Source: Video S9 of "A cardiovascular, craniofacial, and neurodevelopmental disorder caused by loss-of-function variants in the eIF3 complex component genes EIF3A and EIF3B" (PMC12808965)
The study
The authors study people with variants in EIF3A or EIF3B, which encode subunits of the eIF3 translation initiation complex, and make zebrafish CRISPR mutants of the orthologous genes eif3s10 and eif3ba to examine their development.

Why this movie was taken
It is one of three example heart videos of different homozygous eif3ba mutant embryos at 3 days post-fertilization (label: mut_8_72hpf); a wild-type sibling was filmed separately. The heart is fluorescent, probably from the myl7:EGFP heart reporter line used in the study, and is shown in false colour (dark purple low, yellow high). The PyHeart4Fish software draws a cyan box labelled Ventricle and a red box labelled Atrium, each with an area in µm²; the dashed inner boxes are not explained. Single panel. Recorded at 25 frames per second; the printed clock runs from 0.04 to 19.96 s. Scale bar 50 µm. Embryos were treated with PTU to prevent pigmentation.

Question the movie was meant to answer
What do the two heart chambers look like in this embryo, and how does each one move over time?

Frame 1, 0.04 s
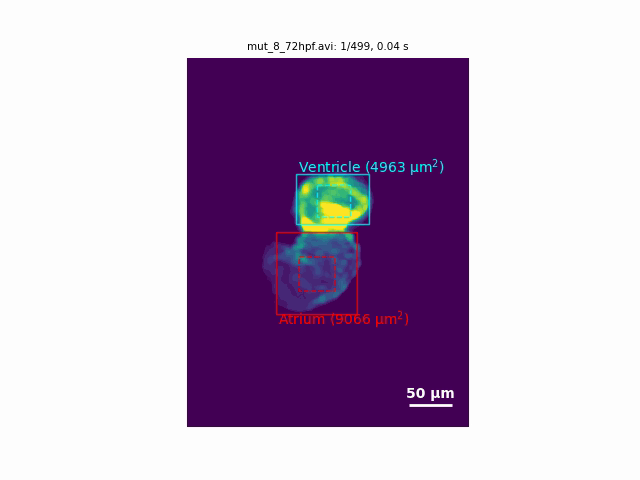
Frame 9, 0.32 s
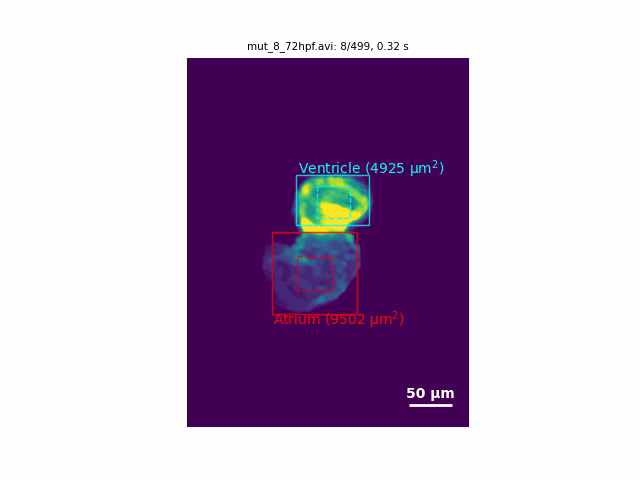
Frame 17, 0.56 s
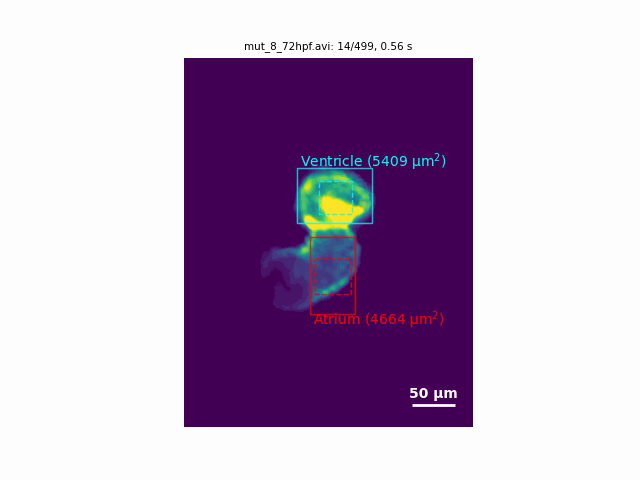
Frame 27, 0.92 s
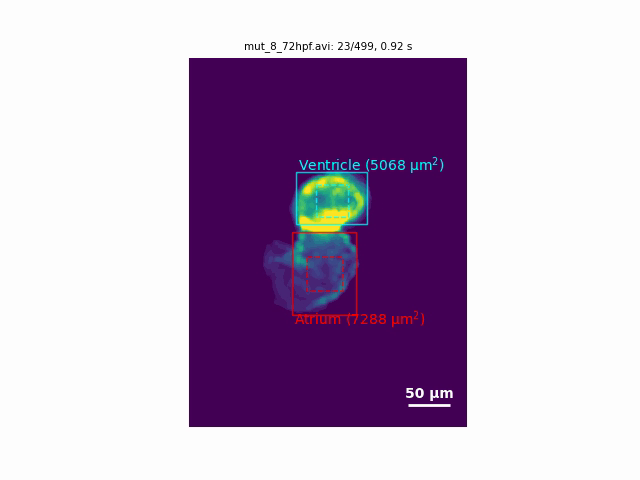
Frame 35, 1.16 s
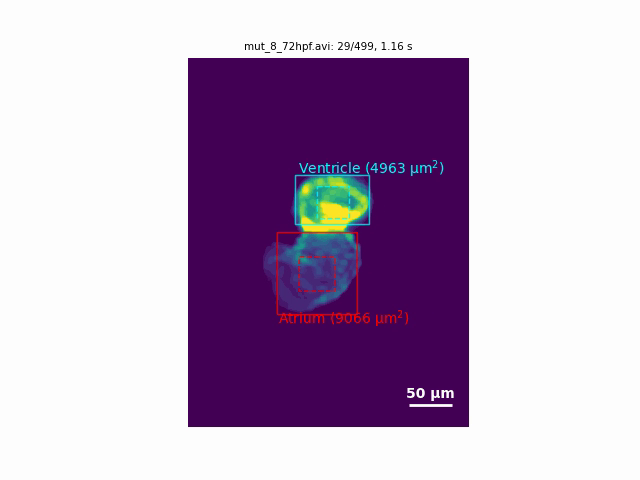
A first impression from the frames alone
Inflow lobe springs back out within about 0.04 s while the canal-side atrium is still squeezing. Seen in frames: at 0.56 s the inflow lobe is indented, and at 0.60 s it is full and rounded while the canal-side atrium is narrowest with bright margins. The same state recurs at 17.12 s (frame 513), and the notes place it at 13.24 s. Elastic recoil or venous return would have to act very fast. Inference: blood driven back by the canal-side squeeze may inflate a weak, already relaxed inflow wall, a paradoxical bulge that would waste atrial work. A travelling contraction in a healthy atrium could also give some of this offset.

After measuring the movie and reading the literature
Atrial squeeze travels normally from inflow to canal
On every beat measured in this mutant fish heart (16 of 16) and in the one healthy sibling filmed (18 of 18), the vein end of the atrium brightens and narrows first and springs back while the end next to the ventricle is still squeezing; the apparent one-frame snap is largely a very faint signal crossing the display's lowest brightness step.

The direct test of the idea, watching which way blood moves, cannot be run here: no blood is labelled. What can be tested is whether the wall motion is peculiar to the mutant. It is not.

In this eif3ba mutant the inflow lobe brightens, fades and notches, then refills while the wall nearer the ventricle is still moving inward. Sixteen beats were found from that wall alone and all 16 had a notch just before; the wall reaches its extreme one or two frames after the notch in 16 of 16. Frames 17 and 18 are true 40 ms neighbours. So the sequence is real.

The sudden snap is overstated. The picture has about 19 grey steps and the lobe is about one step above black. The notch core takes two to three frames to recover. The whole atrial outline shrinks by 10%, while the printed area falls 59% because the software's thresholded box drops the dim lobe (inference, consistent with). The neck beside the canal is already reopening when the lobe is full.

The wild-type sibling behaves the same way: inflow brightness peaks before the canal-side extreme in 18 of 18 beats, and the inflow edge then moves out past its rest position in 18 of 18. mut_86 and Mut_3 follow in 11 of 11 each, though one Mut_3 beat has a short lag and does not fade clearly. Mut_12 and the mmc8 heart were not quantified.

One measurement points the other way. The outward overshoot is larger in all three measured mutants (about 2.7, 2.7 and 4.2 um) than in the wild type (about 1.7 um). With one wild-type heart and an edge set on a dim signal, this is a hint only.

The simplest account is the known travelling contraction from venous end to canal, reported in wild-type and isl1-mutant zebrafish and in younger hearts. Seen here: the order and the wall motion in four hearts. Untested: electrical spread, active relaxation against passive pull or out-of-plane motion, and blood direction.

The source paper's text, legends, Figure 4 and searched supplements treat whole chambers only. The claim of a wasteful, mutant-specific backward bulge is not supported; blood imaging in several siblings and mutants would settle it. The finding is ordinary physiology plus a threshold effect.

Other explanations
1) Blood driven backward inflates a weak inflow wall: about 12% as a mutant-specific contributor. For: outward overshoot in 16/16 main beats, larger in 3 of 3 measured mutants than in 1 wild type. Against: the wild type overshoots in 18/18 beats too; no blood is visible. A small backward push common to all genotypes remains open.
2) Pure display artefact: about 3%. For: the notch is less than one grey step deep. Against: 16/16 beats with independent wall motion, and 40/40 beats in three other hearts.
3) Passive pull by canal-side or ventricular shortening, or out-of-plane motion, as the main cause: about 5%, likely a contributor. For: the lobe dims by about half with little hull change. Not separable in one plane.
4) Venous return refilling the relaxed lobe: compatible with the best explanation, untested.

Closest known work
Nearest: PMC3473062 (opened). Same: wild-type and isl1-mutant zebrafish hearts start contraction in the inflow region and continue it in the atrium. Differs: 2 dpf, no eif3 mutants, no description of inflow rebound in the passages read.
PMC3751826 (opened). Same: peristaltic atrial motion from inflow to canal. Differs: 20-30 hpf, wild type, modelled flow; says the following wave prevents backflow into the inflow tract.
PMC2773122 (opened): reversing flows at times visible in atrium and ventricle, strongest at the AV canal on days two and three; measures blood, not wall.
PMC10126419 (opened): PyHeart4Fish uses fluorescence thresholds for heart and chambers, consistent with the box collapse.
Left as new: only that the known order persists in these eif3 mutants (3 hearts), and an untested hint of larger inflow overshoot.

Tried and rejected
Frame duplication or splicing as the cause. First lobe region included background and gave mixed offsets; dropped. Display scale change: scale bar 40-42 px throughout. Mut_12: averages only, its beats not quantified. First version of this report rested the sibling comparison on 2 beats; replaced by 18. Searches for retrograde flow at the zebrafish sinus venosus gave no closer paper.

